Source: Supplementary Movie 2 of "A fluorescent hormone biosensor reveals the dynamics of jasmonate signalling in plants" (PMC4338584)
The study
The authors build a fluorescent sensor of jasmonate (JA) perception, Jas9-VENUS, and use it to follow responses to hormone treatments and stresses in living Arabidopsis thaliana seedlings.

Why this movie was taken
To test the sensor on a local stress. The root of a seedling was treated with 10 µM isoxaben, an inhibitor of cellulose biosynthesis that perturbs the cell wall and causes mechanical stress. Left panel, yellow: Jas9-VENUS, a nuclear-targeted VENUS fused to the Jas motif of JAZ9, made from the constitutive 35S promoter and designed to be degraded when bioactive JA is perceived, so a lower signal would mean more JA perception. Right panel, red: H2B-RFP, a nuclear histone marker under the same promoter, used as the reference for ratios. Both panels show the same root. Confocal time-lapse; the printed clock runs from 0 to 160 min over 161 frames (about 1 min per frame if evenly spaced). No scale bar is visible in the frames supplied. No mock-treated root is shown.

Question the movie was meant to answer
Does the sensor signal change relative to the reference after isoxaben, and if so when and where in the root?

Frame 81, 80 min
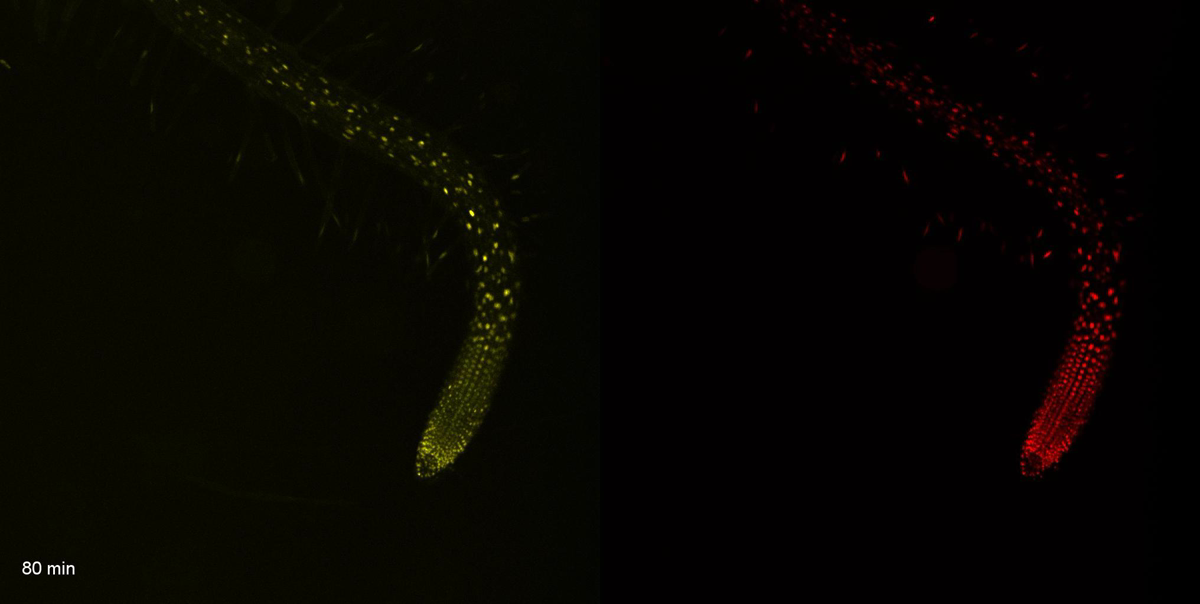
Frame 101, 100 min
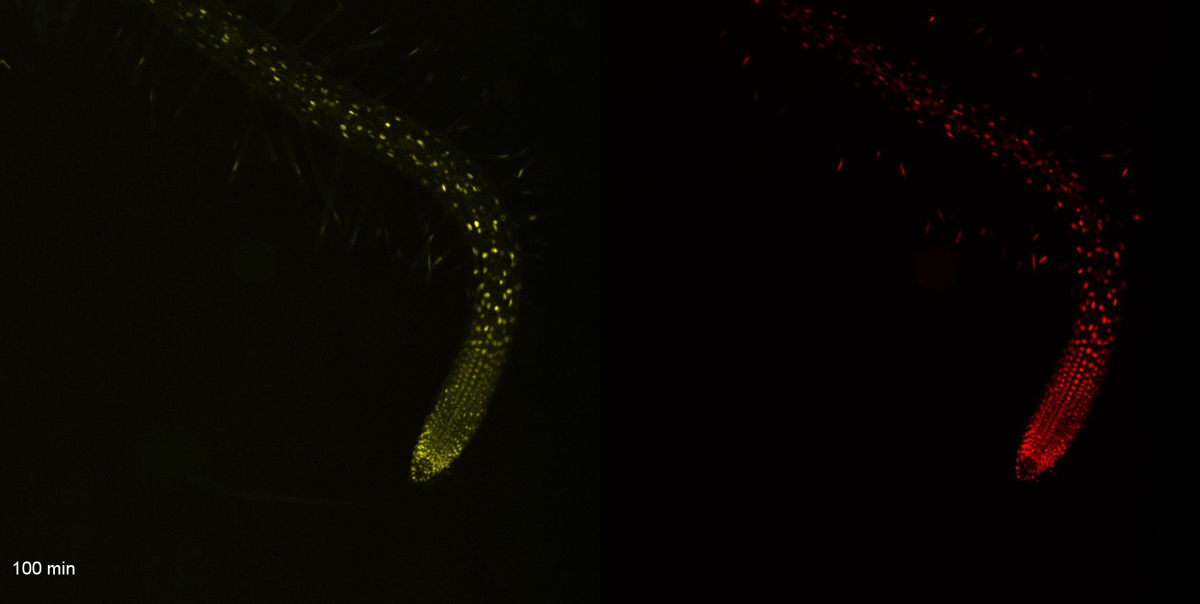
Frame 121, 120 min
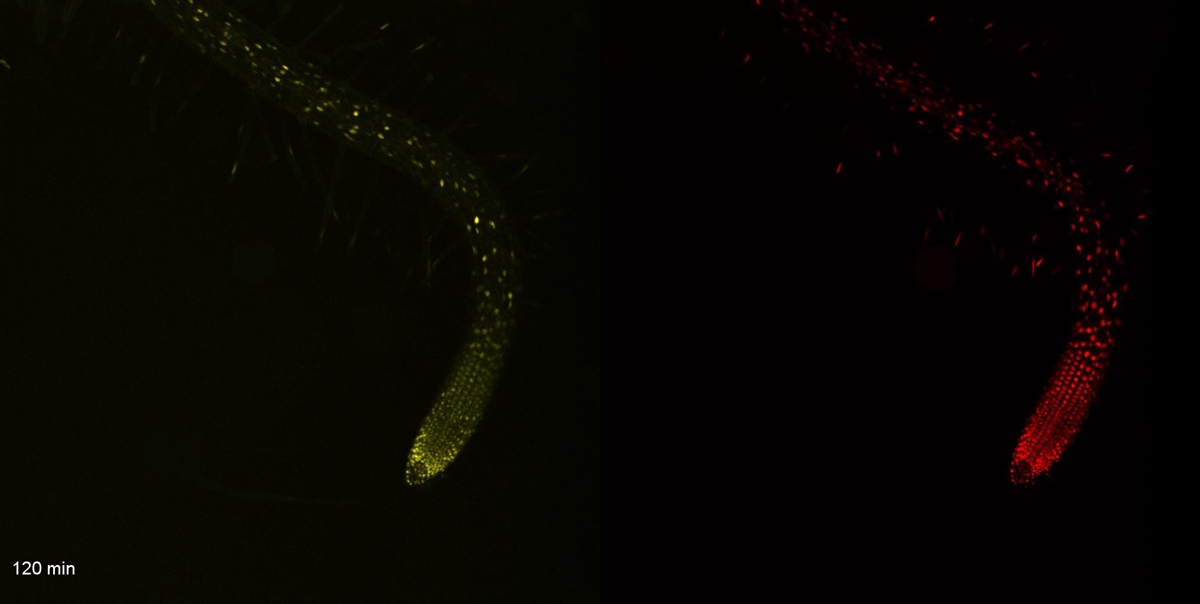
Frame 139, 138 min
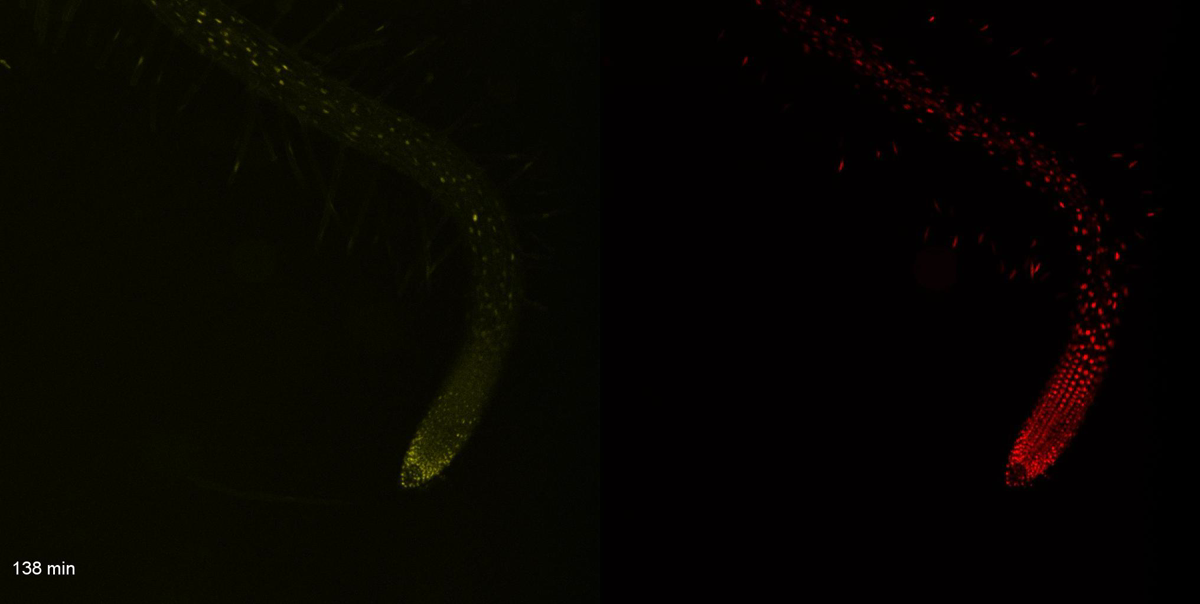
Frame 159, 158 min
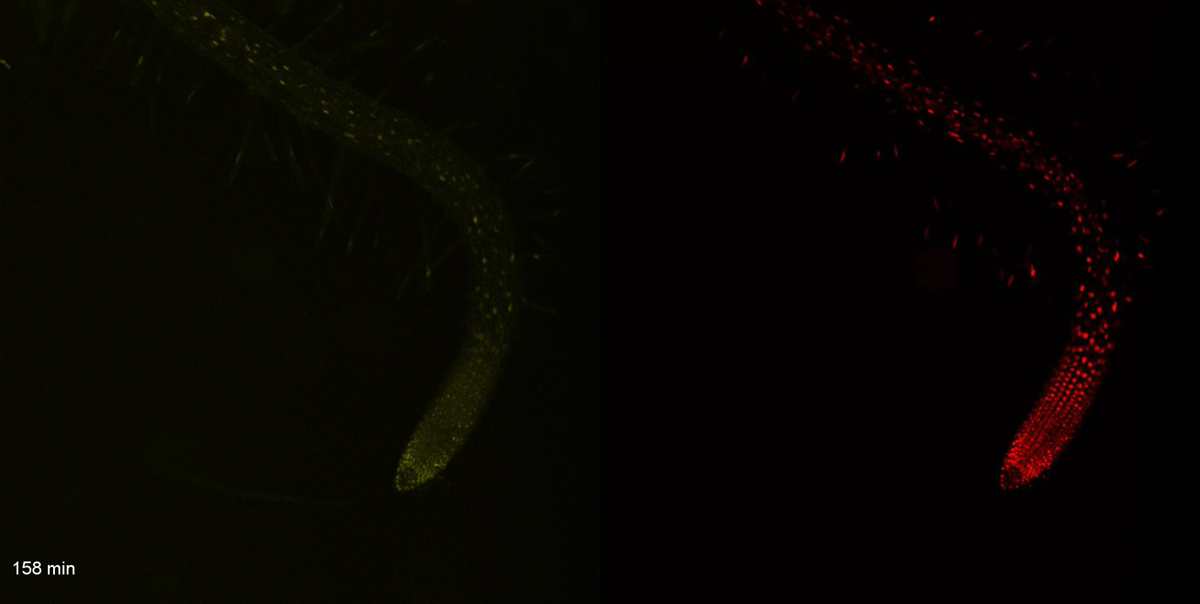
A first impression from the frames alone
Nearly two hours of silence, then an almost switch-like loss. Frames: VENUS holds or rises in this zone through about 110 min, then loses about half by 120 min and about four fifths by 130 min. Knowledge: added JA can clear the sensor quickly, so the delay is probably upstream of COI1. JA synthesis genes are themselves JA-induced. Inference: wall strain may have to cross a threshold, after which positive feedback makes JA-Ile rise abruptly across many cells. A slow build-up of hormone meeting a steep degradation response could also explain it.

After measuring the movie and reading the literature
Delayed sensor loss spreads from the elongation zone
In one root treated with a drug that blocks cellulose synthesis, a sensor that disappears when the stress hormone jasmonate is perceived stays stable for about 110 minutes and is then lost, within 15 minutes in most nuclei of the elongating region and more slowly at the tip; the paper already plots this delay and drop.

What is not known comes first: this is one root, no JA-insensitive or JA-deficient plant was shown under isoxaben, and neither dose nor turgor was varied. The cause of the delay and of the steepness is therefore untested.

The observation holds. In the upper meristem and elongation zone, 44 of 51 tracked nuclei keep at least 0.8 of their plateau from 60 to 105 min, 46 of 51 begin to lose signal at 105 min or later, and 37 of 51 then fall from 90 to 10 % within 15 min. The red marker stays level there, with 4 of 51 nuclei below 0.9, and the frames show no jumps or repeats. The stated amounts, half by 120 and four fifths by 130 min, fit the elongating nuclei; raw values in the meristem fall less (9 of 31 below half at 120 min).

'Switch-like across many cells' is too strong. A saturating agonist given at once clears 25 single nuclei in about 7 min, so a fast fall is what this sensor does once perception is strong. The degradation rate rises over some 10-15 min rather than stepping. None of 13 tip nuclei falls within 15 min. The sensor barely responds to 10 nM coronatine but is cleared by 1 uM, so smooth hormone build-up could be silent and then look abrupt. A feedback threshold is not excluded: a logistic rise fits best in the earliest zone.

The loss is also not simultaneous. Toward the tip, half-loss comes later with distance (61 nuclei, rho -0.95). Toward the shoot it does too (61 nuclei, rho 0.60; 23 of 27 far nuclei late), but onset is only weakly ordered (rho 0.31) and the fine-binned half-loss test was not significant. A spreading signal is one reading; graded sensitivity or damage is another.

The source paper already reports the core: start in the elongation zone around 110 min and movement to neighbouring regions, with this root in Fig. 2c, the plateau and drop against a mock in Fig. 2d, and regional delays in Fig. 2e. Other work has bulk JA at 7 h after isoxaben and places loss of cellulose synthase at about 20 min and swelling within 4 h, so a delay is expected.

Verdict: real, and in print. The interpretation is half right: a delay upstream of COI1 is likely; threshold and feedback are unsupported. New here are only the single-nucleus rates and a tentative shootward limb, in one root.

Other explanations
1. Wall-strain threshold plus JA positive feedback (first reader), about 0.2. For: plateau then steep loss. Against: slow fall at the tip (0 of 13 within 15 min); a linear rise in rate fits better than a logistic rise in 4 of 5 zones, but the logistic wins at 180-220 px, the earliest zone (BIC -514 against -500), so feedback is not excluded. No test of dose, turgor or synthesis.
2. Slow hormone build-up meeting a steep sensor response (also named by the first reader), about 0.5. For: in Fig. 1d 10 nM coronatine barely acts, 100 nM takes tens of minutes, 1 uM about 10 min. Not excludable here and not separable from 1.
3. Slow isoxaben uptake explaining part of the delay, about 0.2. For: drug is added in liquid beside the seedling. Tip speed falls from 0.54-0.65 to about 0.4 px/min in the first hour, which suggests earlier action, but without a mock this is weak.
4. Mechanical event near 110 min (agar pressure clears the sensor in <20 min, Fig. 2b), about 0.05. Against: shifts no more than 0.1 px and ordered onset.
5. Bleaching, focus or display, <0.03. Against: level RFP outside the extreme tip, local order, no comparable loss in the mock curve of Fig. 2d.
6. Reduced sensor synthesis, <0.05. Against: fall nearly as fast as with coronatine. H2B is long-lived, so RFP alone would not exclude it.

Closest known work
Nearest: PMC4338584, the source (opened). Same root, delay, drop, start in the elongation zone and tipward spread. Left as new after it: per-nucleus fall times set against coronatine, and timing of the shootward limb, in one root.
PMC6994178 (opened in part): 600 nM isoxaben gives ROS in roots within 30 min and JA accumulation measured at 7 h; lignin and callose are sorbitol-sensitive. No JA time course in minutes or by cell.
PMC7618880 (review, opened in part): isoxaben removes cellulose synthase complexes within 20 min; swelling and growth inhibition within 4 h; THE1 modulates JA production. Makes a delay unsurprising.
PMC5786559 (opened in part): JA accumulation is a hallmark of the isoxaben response and altered in anp mutants; bulk.
PMC10828196 (opened for terms): nothing relevant found.
Reports linking turgor-driven compression to JA in cellulose-deficient roots are only remembered; searches did not return them, so they are a lead and not evidence.

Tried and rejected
Early gradual decline in single nuclei: 7 of 51 nuclei (80-220 px) go below 0.8 at 60-105 min and 13 of 51 at 10-105 min; bins beyond 200 px vary by up to about 30-40 % before 90 min. I take these for focus, tracking and bin changes, but that is not proven. First onset detector began at 60 min and caught noise; replaced. First kymograph crashed, rerun. Shootward order: strong in broad bins, half-loss not significant in fine bins with a failed outer fit, re-tested on single nuclei and found for half-loss, weak for onset. Bin 275-300 px was late against the trend (half-loss 134 min; one bright persistent nucleus is visible there). Root width as a swelling measure depended on VENUS brightness and was dropped. Growth slowing before sensor loss has no mock, so no claim.

